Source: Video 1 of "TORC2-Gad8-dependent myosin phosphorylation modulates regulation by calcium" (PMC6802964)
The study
The authors ask whether phosphorylation of one serine (S742) in the neck region of Myo1, the only class I myosin of Schizosaccharomyces pombe, affects its calmodulin light chains, its behaviour in cells, endocytosis and polarised growth. They combine biochemistry with live imaging.

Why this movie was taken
It is part of the basic description of Myo1 in living cells, at the level of single molecules. The cell carries mNeongreen.myo1 in place of the endogenous gene, so green reports Myo1. It is filmed by TIRF microscopy, which shows fluorescence at and close to the membrane next to the coverslip, at 63 frames per second and 23°C. Single panel; scale bar 2 µm. The first frame is labelled as an average of all frames. A white outline, probably the cell edge, is drawn around the green area. Other white lines are tracks of detected spots; camera noise forms part of the background. The movie closes with a plot made from a longer, 50 s recording. No clock is printed.

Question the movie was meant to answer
How do individual Myo1 molecules behave at the plasma membrane, how long do they stay and how much do they move?

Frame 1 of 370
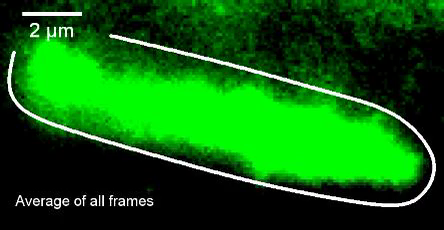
Myo1 is fission yeast's only class I myosin, a single-headed motor that links actin to the plasma membrane. Its head binds actin and hydrolyses ATP, its neck carries calmodulin light chains, and its tail binds acidic lipids and, in other work, helps activate Arp2/3-driven actin assembly. That work places Myo1 mainly at endocytic actin patches, which cluster at growing cell ends or at the division site. There it helps the membrane bend inward against high turgor. Myo1 probably also exchanges between the cytoplasm and the membrane outside patches, and filming at 63 frames per second should separate these brief, mobile visits from longer stays in patches.

This rod-shaped cell, roughly 14 µm long and so near division size, has mNeongreen-Myo1 along its whole cortex facing the glass, with no dark gap between the ends. The signal is narrower than the outline, as expected if the rounded sides curve out of the TIRF field. Myo1 is therefore not confined to the tips, but because this frame sums all visits and is saturated, it cannot show whether the tips are enriched, how long each molecule stays, or how much of the signal is cytoplasmic Myo1 or autofluorescence just beneath the membrane.

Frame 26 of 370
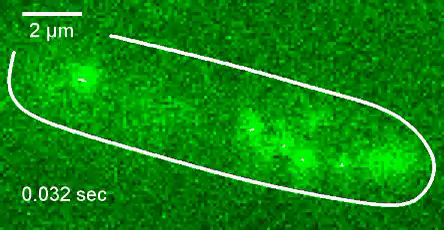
At any instant Myo1 occupies only a few places on the membrane facing the glass. At 0.032 s on the movie's clock, about two exposures in, five spots carry tracks: one near one cell end, the others spread from mid-cell toward the opposite end. The stretch between holds only a faint haze, so the continuous cortex in the average is built from signal summed over time, with strong contrast, rather than a standing coat.

The spots are probably not all alike. The brightest is about 0.8 µm wide, too broad for one well-focused molecule, and is probably an endocytic patch holding many Myo1 copies. The wide, untracked glow at the opposite tip may be several overlapping patches. Small, dim spots such as the one nearest that glow are better candidates for single molecules. Tracks span roughly 0.1–0.3 µm, but over such a short time localisation error could account for much of this, and no residence time can be read yet.

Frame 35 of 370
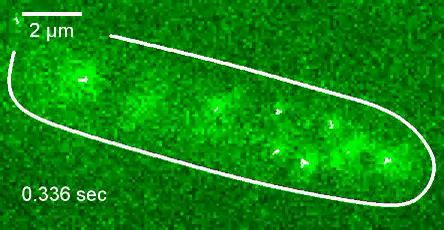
Myo1 is turning over at the membrane within tenths of a second, at some sites much faster than others. Of the five tracked spots, three between mid-cell and the far tip end by 0.224 s, including the small one thought to be a single molecule, while two new ones appear by 0.192 s and are still there at 0.336 s. More arrive nearby and at the far tip. Losses probably reflect Myo1 detaching, though bleaching or movement out of the TIRF layer would look the same.

The bright spots near one tip and past mid-cell persist throughout, as expected of endocytic patches, which last many seconds in other work. Width alone is a poor guide, however, because broad mid-cell glows also vanish within 0.2 s.

Tracked Myo1 wanders only about 0.2–0.4 µm, which suggests slow or confined motion rather than travel along actin. Faster molecules may blur and escape tracking, and a track outside the cell suggests some false detections.

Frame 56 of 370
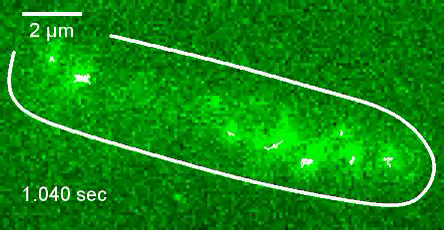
Over this 0.7 s Myo1 shows two behaviours more clearly. Near one tip and just past mid-cell, Myo1 stays anchored from 0.336 to 1.040 s, and the accumulated tracks widen only to about 0.4–0.5 µm. This is far less than free diffusion in the membrane would usually produce, so these are probably endocytic patches where actin, coat proteins and lipids hold many copies.

Myo1 also settles at a new site between the first of these and the tip itself. No spot is there at 0.87 s, a track starts by 0.98 s, and most of the final brightness is reached by 1.040 s. Such sudden arrival suits one or a few Myo1 molecules binding better than a patch, which assembles over several seconds in other work (PMC4527290), although the saturated display hides the copy number.

Elsewhere Myo1 keeps exchanging. One mid-cell visitor lasts from 0.336 to 0.672 s and is gone by 0.800 s, while two others on the flanks leave by 0.560 s. A newcomer tracked by 0.928 s spans about 0.6 µm by 1.040 s. That suggests diffusion rather than motor stepping, although neighbouring spots could have been linked by mistake.

The broad, shifting mid-cell glow, mostly untracked, probably combines blurred, fast-moving Myo1 with molecules slightly deeper. At the far tip, tracking lapses and resumes over a lasting glow, so a track ending is weaker evidence for detachment than I suggested earlier.

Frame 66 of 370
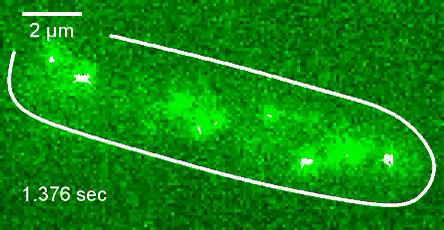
Myo1 is visiting the membrane only briefly in mid-cell, while staying put at a few fixed sites. A new visitor tracked by 1.104 s on one flank covers about 0.6 µm, partly doubling back, and is gone by 1.296 s. If the links are correct, that is nearly 4 µm/s overall, faster than class I myosins usually move along actin. The motor is therefore unlikely to be driving it, and lipid-bound diffusion fits better. The earlier wide-ranging visitor reaches about 0.75 µm and is lost by 1.264 s. By 1.376 s three new visitors are tracked in mid-cell.

The two sites near one tip, the one past mid-cell and the one closest to the far tip persist with little added spread, which supports anchoring in patches.

The broad glow rearranges over micrometres within 0.08 s, too fast for patches to assemble or move. It is probably mostly Myo1 diffusing in the cytoplasm near the membrane, although several molecules binding at once could contribute.

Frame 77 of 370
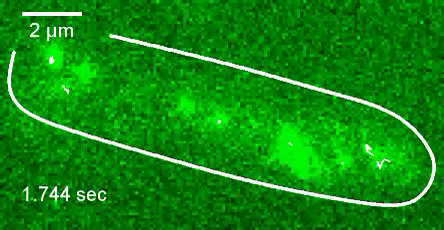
Myo1 is still exchanging quickly in mid-cell, but the long stays are now being interrupted. One mid-cell visitor, tracked by 1.504 s, zigzags about 0.6 µm by 1.600 s, turns back on itself by 1.680 s and is gone by 1.744 s. Another covers about 0.5 µm between 1.504 and 1.600 s. Turning at these speeds again fits diffusion of lipid-bound Myo1 better than stepping along actin. A third visitor barely moves from 1.376 to 1.600 s, perhaps briefly held by actin or a cortical protein.

The site nearest the far tip loses its track between 1.536 and 1.600 s, and its signal is weak by 1.744 s while wandering tracks appear nearby. I called it a patch, but so faint and abruptly lost a spot may have been only one or a few Myo1 molecules that detached or bleached. Two other long tracks also end by 1.744 s, but Myo1 signal remains there, so the tracking probably failed, past mid-cell perhaps because a broad glow merged with the site. The outermost site near the opposite tip remains anchored.

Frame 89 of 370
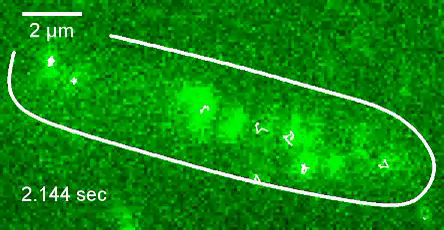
Myo1 still splits between short, wandering visits and one firmly held site. The outermost site near one tip stays tracked throughout with little added spread, as expected of a patch. In contrast, a mid-cell visitor is gone by 1.872 s, and one near the far tip wanders over about 0.7 µm before it is lost by 2.080 s. Past mid-cell, another moves roughly straight for 0.4 µm by 1.872 s, then turns and lingers within about 0.5 µm until 2.144 s. Such reversal suits a lipid-bound tail diffusing or meeting a transient obstacle better than steady motor stepping.

Broad mid-cell glows build from about 1.936 s and stay compact for some 0.2 s. This weakens my earlier reading of them as mostly freely diffusing cytoplasmic Myo1, which should disperse over micrometres in that time. Moving autofluorescent organelles or Myo1 clusters beneath the membrane are possible, so tracks inside these glows may not follow single molecules.

Tracks on and outside the cell edge again suggest some false detections.

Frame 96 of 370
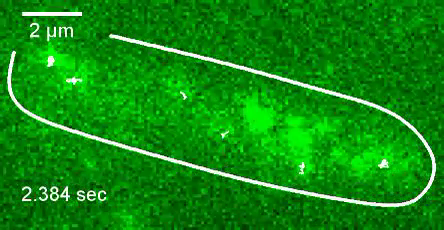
Myo1 is now held at more sites near the tips, while mid-cell binding stays brief. The outermost site near one tip is anchored throughout. Its inner neighbour is also tracked for the whole 0.24 s, although its track stretches to about 0.5 µm, so it is held more loosely or is harder to localise. Near the far tip another stays within roughly 0.3 µm.

Mid-cell, one visitor is lost by 2.176 s and the looping one by 2.304 s. The flank site just past mid-cell loses its track by then too, but a new one starts almost on top of it. This could be a fresh Myo1 at the same patch or just a broken track, so single track lengths may underestimate residence.

One broad mid-cell glow breaks up by 2.272 s, leaving narrow tracked spots. Myo1 beneath the membrane may have bound there, or the glow may simply have hidden molecules already present. Another stays compact for nearly 0.2 s, again arguing against freely diffusing single molecules.

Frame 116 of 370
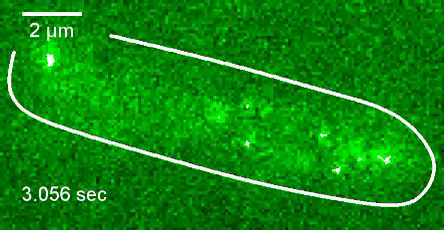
Myo1 turns over almost completely here except at one anchored site. The outermost site near one tip, which appeared just before 1.0 s, has now been tracked with little spread for about 2.1 s, longer than any other visit that began during filming. Its signal has stayed fairly level since arrival as far as the saturated display shows, so it could be an endocytic patch or one or a few firmly held Myo1 molecules. Every other visitor tracked at 2.384 s loses its track by 2.480 s.

The inner neighbour changes most: a fresh track there zigzags over about 0.8 µm by 2.608 s, a shorter one follows, and by 2.944 s only haze remains. I read this site as anchored Myo1, and its signal was broad and strong at first but has faded since about 1.3 s. A patch losing Myo1 followed by repeated visits from mobile molecules fits best, although movement out of the TIRF layer is also possible.

Toward the far tip, three visitors tracked by 2.944 s barely move by 3.056 s, so some short-lived Myo1 is briefly confined, perhaps by actin or a coat protein.

Mid-cell, a compact glow at 2.816 s shrinks and is gone by 3.056 s, leaving small separate spots. That fits objects or clusters moving beneath the membrane.

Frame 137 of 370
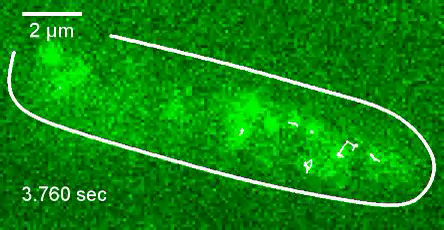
Myo1's longest tracked stay appears to end, yet its signal does not leave. The outermost site near one tip is still tracked at 3.152 s and loses its track by 3.280 s, but a compact glow of similar strength stays in the same place to 3.760 s. Myo1 probably persists there and defeats the tracker by blurring or merging with neighbouring haze. Its track of about 2.3 s is therefore a minimum for the site, and need not be the dwell of one molecule.

Toward the far tip, one visitor tracked by 3.152 s wanders, shifts about 0.5 µm between 3.280 and 3.424 s, then barely moves until 3.760 s. If correctly linked, Myo1 diffused on lipids and was then held, perhaps by actin or a coat protein.

Almost every other track is gone at 3.424 s, with new ones by 3.520 s. Independent molecules would rarely leave together, so changing detectability beneath broad glows probably contributes. One newcomer on the flank loops within about 0.4 µm, suggesting confinement.

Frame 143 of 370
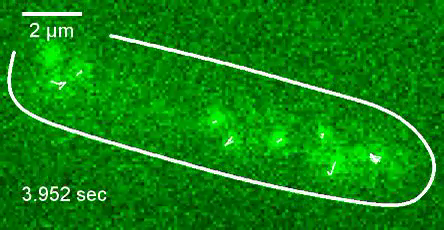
Myo1 is held at one site near each tip while it turns over in mid-cell. Nearest the far tip, a visitor first tracked at about 3.62 s stays within about 0.4 µm through 3.952 s, so it has been confined for some 0.3 s, perhaps by actin or a coat protein. It is not the earlier wanderer, which lay over 0.5 µm further from the tip and loses its track by 3.824 s after about 0.7 s. The outermost site near the opposite tip still glows in place without a track, so Myo1 persists there.

The mid-cell glow swells to over 1 µm by 3.792 s, then collapses to haze between 3.824 and 3.856 s. A patch could not disassemble in some 30 ms, so something beneath the membrane probably left the TIRF layer.

Four tracks end together by 3.824 s, the wanderer among them, and two of them lie well away from the brightest glow, so masking cannot fully explain this. Narrow tracked spots appear from 3.888 s. These could be fresh Myo1 binding or molecules newly detectable as haze cleared. The looping flank track persists to 3.920 s almost unchanged over fading signal, so it may slightly overstate dwell.

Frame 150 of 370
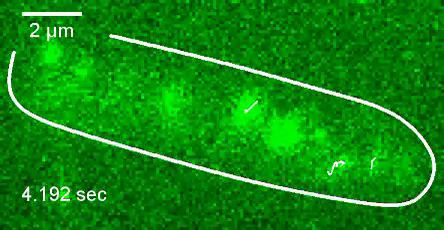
Myo1 is being released from most sites, including the one near the far tip that seemed captured. That track ends by 4.032 s after about 0.4 s, so the hold was brief. By 4.160 s a short track starts within about 0.2 µm, perhaps fresh Myo1 binding the same actin or coat proteins, or the same molecule re-detected.

A mid-cell newcomer shifts about 0.5 µm between 4.032 and 4.096 s, then hardly moves. At roughly 8 µm/s this cannot be motor stepping, since a budding-yeast relative slides actin at no more than about 0.9 µm/s (PMC10406613). A false link to the growing glow there is likeliest, with an unusually large diffusive step possible.

The flank visitor spreads gradually to about 0.7 µm with bends, as slower lipid-bound diffusion would.

A narrow tracked spot swells into a glow over 1 µm wide by 4.096 s and persists. Patches assemble over seconds in other work, so something probably approached from beneath. I suggested this spot was fresh or newly detectable Myo1; it may instead have been that object arriving. The outermost site near the opposite tip still glows in place, untracked.

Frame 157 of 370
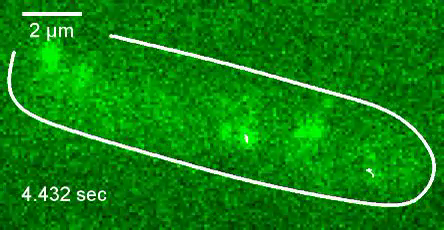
Myo1 completes another near-total turnover: all three visitors tracked at 4.192 s lose their tracks by 4.368 s, and different ones are tracked by then. The most stable newcomer, in mid-cell, starts by 4.256 s and stays within about 0.3 µm through 4.432 s, so Myo1 can be briefly confined outside the tips. A second mid-cell visitor and one at the inner site near the opposite tip are lost by 4.432 s, although signal persists at the latter.

Near the far tip, a third successive track begins within about 0.3 µm of the last. This favours a lasting binding site that Myo1 revisits, perhaps actin or coat proteins, though one flickering molecule could look similar.

The broad glow breaks up by 4.224 s, and a compact one appears nearly 1 µm away by 4.368 s. That is too fast for patch turnover and again suggests moving material beneath the membrane. The outermost site still glows in place, untracked.

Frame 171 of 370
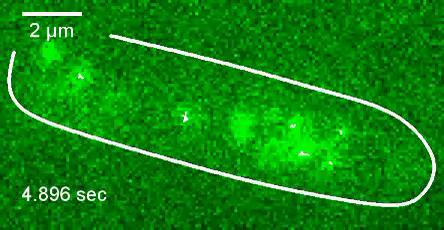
Myo1 is arriving at several new places on the membrane and moving little once there. The clearest visitor, toward the far tip, is tracked by 4.656 s and stays within about 0.4 µm through 4.896 s. A broad glow fades around it by 4.832 s and returns, over 1 µm wide, by 4.896 s. Because the track survives this, it probably follows Myo1 held at the membrane, perhaps by actin or a coat protein, while the glow comes from separate material beneath. The glow therefore does not always defeat tracking.

The confined mid-cell newcomer curls through about 0.4 µm and is lost by 4.656 s, after at least 0.34 s. Its signal has faded too, so Myo1 detached or bleached.

Near the far tip, the third track ends by 4.496 s and little signal remains there at 4.896 s, weakening my idea of a lasting binding site. At the opposite end, the outermost site still glows untracked, and its inner neighbour is tracked again, which fits repeated binding.

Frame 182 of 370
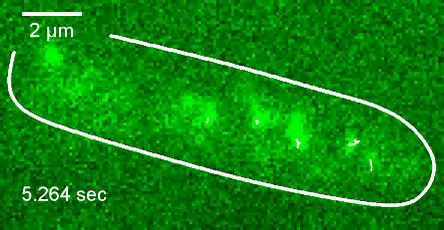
Myo1 keeps exchanging on the membrane: every visitor tracked at 4.896 s has been replaced by 5.264 s, yet several replacements barely moved while they stayed. Toward the far tip, three tracked by 5.040–5.104 s remain within about 0.2–0.4 µm. One is lost by 5.264 s and two persist, so most Myo1 visits here look brief but confined, probably by actin or coat proteins. A mid-cell visitor instead spreads to about 0.5 µm along a bent path before it is lost by 5.200 s, as slow lipid-bound diffusion would.

The visitor I read as separate from the glow disappears by 4.960 s just as the glow fades around it, which weakens that reading. The glow becomes nearly 2 µm long at 5.040 s and loses its outer parts by 5.104 s, too fast for patch turnover, but a core about 1 µm long stays in place past mid-cell to 5.264 s. Some of this material is therefore held near the membrane, unlike the glows that vanish at once.

The inner site near the opposite tip loses its track, is retracked about 0.2 µm away by 5.136 s, then fades to haze, as expected of repeated visits. Its outer neighbour keeps glowing in place, now for about 4.3 s.

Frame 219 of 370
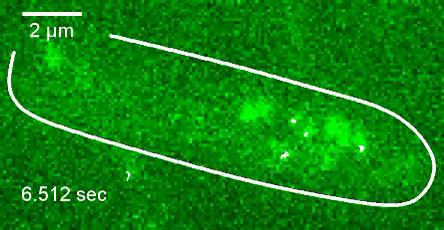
Myo1 remains at the outermost site near one tip throughout. Its glow is level through about 5.9 s, then dims by perhaps a fifth and still forms a compact spot at 6.512 s. A partial loss after about 5 s at the site suits one of a few molecules leaving, or slow bleaching, as well as a patch beginning to disassemble; the saturated display prevents counting copies. In other yeast work Myo1 stays at the membrane while the vesicle moves inward (PMC4527290), so internalisation is a weaker explanation.

Past mid-cell, a glow over 1 µm long keeps its place until about 5.9 s before breaking up, so it lasted about 1 s. It could be Myo1 clusters or an organelle held near the membrane.

Mid-cell, two visitors are held for at least 0.4 s each. One stays within about 0.3 µm from 5.904 to 6.304 s, and the other barely moves from 6.112 to 6.512 s while a broad glow first covers it, then lies about 1 µm away. This supports membrane-held Myo1, perhaps bound to actin, as distinct from glowing material beneath.

Near the far tip, one visitor instead roams about 0.9 µm by 5.664 s and is lost by 5.904 s, as lipid-bound diffusion would allow.

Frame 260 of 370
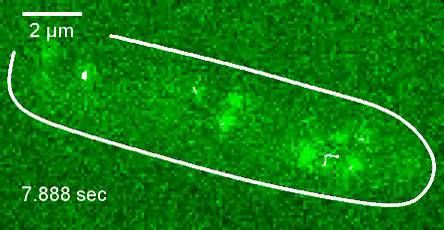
Myo1 leaves the outermost site near one tip, and does so suddenly. A compact spot persists there through about 7.55 s, then drops to diffuse haze by about 7.7 s, some 6.6 s after it appeared. Arrival and loss each within about 0.2 s suit one or a few Myo1 molecules held in place and then detaching or bleaching better than a large patch, which assembles and disassembles over seconds in other work (PMC4527290). A small patch is not excluded, because this is long for single Myo1 molecules in patches, which average about 1 s (PMC6977972).

At its inner neighbour, one visitor spanning about 0.4 µm is lost by 7.184 s. Another is tracked from about 7.42 s and holds still to 7.888 s, so Myo1 binds there again and this time stays.

Past mid-cell, one visitor stays within about 0.4 µm from 6.512 to 6.976 s, then is lost, as expected of Myo1 briefly held by actin or a coat protein. Toward the far tip, a track about 0.8 s long lengthens to about 0.7 µm along a nearly straight line by 7.424 s, but a later one turns sharply. Straightness alone is therefore weak evidence for motor stepping; diffusion or linked neighbours remain more likely.

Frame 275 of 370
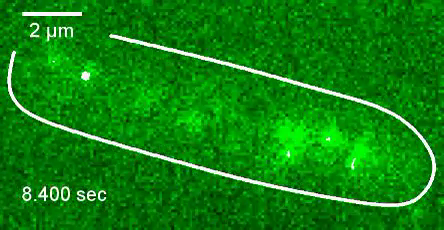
Myo1 is now held most firmly at the inner site near one tip. One unbroken track there, begun at about 7.42 s, stays within about 0.3 µm to 8.400 s, nearly 1 s. My "repeated visits" reading therefore has to allow occasional long holds, perhaps on actin or coat proteins; a stay of this length is typical of single Myo1 molecules in endocytic patches in other work (PMC6977972). Without clear brightening, a new patch is not established. The neighbouring outermost site shows only faint, brief signal at 8.400 s, too little to call a return.

Elsewhere Myo1 exchanges quickly. One mid-cell flank site is tracked through 8.128 s, then by a fresh track almost on top of it until 8.320 s, and is lost by 8.400 s. Another flank visitor, tracked by 8.224 s, doubles back over about 0.5 µm and is also lost by 8.400 s, as lipid-bound diffusion would allow.

Toward the far tip, tracks end and restart within about 0.1 µm as broad glows spread over some 3 µm by 8.320 s. Rebinding and interrupted tracking cannot be distinguished there.

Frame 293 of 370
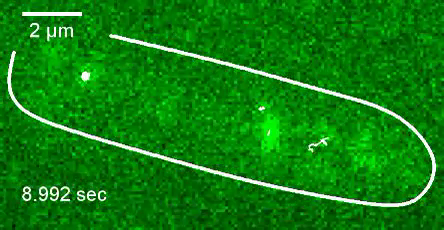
Myo1 remains held at the inner site near one tip, where the same unbroken track stays within about 0.3 µm through 8.992 s, a hold of nearly 1.6 s so far. That favours capture by actin or coat proteins, possibly in a young patch, but the surrounding signal only fluctuates and no sustained recruitment is clear. Its outermost neighbour is tracked at about 8.42–8.66 s and again at 8.72–8.89 s, then returns to haze. Myo1 therefore still visits this vacated site briefly without staying.

Toward the far tip, one visitor present by 8.592 s lingers, shifts about 0.3 µm between 8.688 and 8.800 s, then doubles back, covering about 0.7 µm in all. If correctly linked, this stop-and-go path suits lipid-bound diffusion with brief confinement better than motor stepping. A mid-cell visitor curls over about 0.3 µm and is lost by 8.800 s. Past mid-cell, a glow about 1 µm long appears between 8.896 and 8.992 s, too fast for patch assembly, so material probably moved in from beneath.

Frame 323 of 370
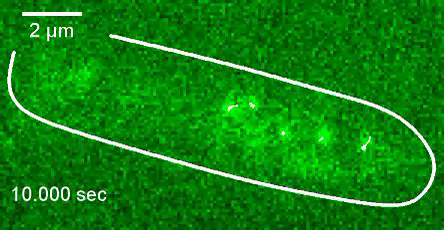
Myo1 persists at the inner site near one tip even though its track ends. The track stays still until 9.16 s and is lost by 9.328 s, a hold of about 1.7 s. A compact glow then marks the site through 9.664 s, and weaker signal remains at 10.000 s. This favours capture in a small actin patch that exchanges Myo1 more than detachment when tracking stopped, although recruitment still has not clearly built up. The outermost neighbour is visited once more, with little movement, from about 9.03 to 9.40 s.

Elsewhere, a visitor past mid-cell turns almost at a right angle after about 0.7 µm and is lost by 9.504 s, fitting lipid-bound diffusion or a false link to a neighbour. Nearest the far tip, Myo1 is tracked at one place within roughly 0.5 µm from about 9.06 s, in two successive tracks separated by a gap of under 0.1 s near 9.30 s, and is lost by 9.840 s. Rebinding at a favoured spot or a brief detection lapse could explain the gap.

Only this site is tracked inside the cell at 9.664 s; five are by 9.840 s. One lies within about 0.1 µm of a spot tracked at 9.504 s, so either Myo1 revisited a binding site or detection lapsed.

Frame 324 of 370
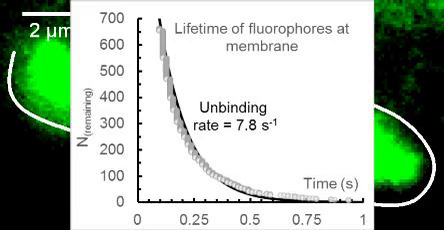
Myo1 typically stays on the membrane for only about a tenth of a second. The plot, made from the longer 50 s recording, gives an unbinding rate of 7.8 s⁻¹, a mean stay of about 0.13 s and a half-life near 0.09 s. Of roughly 660 tracks lasting at least 0.1 s, only about 40 reach 0.5 s. The 10 s shown here agree: about 13 of 199 such tracks reach 0.5 s. The 0.3–0.8 s visits I followed were therefore the rare long tail, not typical behaviour.

Near-exponential loss fits one main release step, probably the lipid-binding tail letting go. However, counts fall below the fitted curve early and lie above it after about 0.4 s, so a smaller, longer-held population is possible, perhaps bound to actin or coat proteins. In other work, single Myo1 molecules in endocytic patches average about 1 s (PMC6977972), which would fit such a tail. No plotted lifetime reaches 1 s, although the holds near one tip were tracked for 1.7–2.3 s, so those were probably excluded or cut into shorter tracks. Bleaching and broken tracks would also shorten stays, so true unbinding may be slower.

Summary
Myo1 reaches the membrane from the cytoplasm, probably binds acidic lipids through its tail, and soon leaves unless something holds it. The average shows Myo1 signal along the whole cell face near the glass, but at any instant only a few spots are present, so that coverage builds up from many visits.

In mid-cell and toward the far tip, Myo1 came and went within tenths of a second throughout. Some visitors wandered 0.5–0.9 µm with sharp turns, which suits diffusion on lipids. Others stayed within 0.2–0.4 µm, perhaps held by actin or coat proteins.

Two sites near the opposite tip held Myo1 longer. The inner one was broad, strong and tracked from the start to 1.7 s, then faded by about 3 s, as an endocytic patch might. It later had repeated visits, then one hold from 7.4 to 9.2 s. The outermost site switched on at about 1.0 s, was tracked until 3.2 s, glowed in place with modest dimming after about 5.9 s, and vanished within about 0.2 s near 7.6 s. Such abrupt arrival and loss suit one or a few held molecules better than a large patch, though the saturated display prevents counting. The 50 s recording gives an unbinding rate of 7.8 s⁻¹.

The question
Partly answered. Residence is the clearer part: the plot (frame 324) gives a mean stay of about 0.13 s, and few tracks reach 0.5 s, in the plot or in the 10 s shown. True stays may be longer, because bleaching and broken tracks shorten them.

Movement is small. Half the drawn tracks that last at least 0.1 s span no more than about 0.26 µm, and about 15% reach 0.5 µm, some confined (frames 143, 219), others wandering and reversing (frames 66, 77). How their spread grows with time suggests diffusion near 0.05 µm²/s, a rough estimate from drawn tracks. That is far above the 0.0017 µm²/s reported for Myo1 in endocytic patches (PMC6977972). Apparent speeds of 4–8 µm/s exceed motor stepping (a yeast relative slides actin at up to about 0.9 µm/s, PMC10406613), and the largest jumps are probably false links. Single-molecule identity is not proven: spot brightness is saturated and some tracks lie outside the cell.

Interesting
1. Myo1 may have two bound states. Lifetimes fall below the single-exponential curve early and above it after about 0.4 s, perhaps because actin or coat proteins hold a minority for about 1 s, as reported in patches (PMC6977972). Moderate confidence. Compare one- and two-component fits, with bleaching measured, after latrunculin treatment and in head or tail mutants.

2. Many broad glows of 1–2 µm appear, shift or vanish within 0.03–0.1 s, faster than patches turn over, although one past mid-cell kept its place for about 1 s (4.9–5.9 s). They could be autofluorescent organelles, cytoplasmic Myo1 or Myo1 clusters beneath the membrane. I am confident the fast ones are not assembling patches, but unsure what they are. Film untagged cells, and label organelles in a second colour.

3. Brief visits continue at the vacated outermost site (8.4–9.4 s) without a lasting return, while its neighbour holds Myo1 longer. Near the far tip, four successive tracks also fall within about 0.4 µm between 8.35 and 9.76 s. Leftover lipids or proteins may favour rebinding. Low confidence from one cell. Film Myo1 with an actin-patch marker, and compare visit rates at old sites with random membrane.

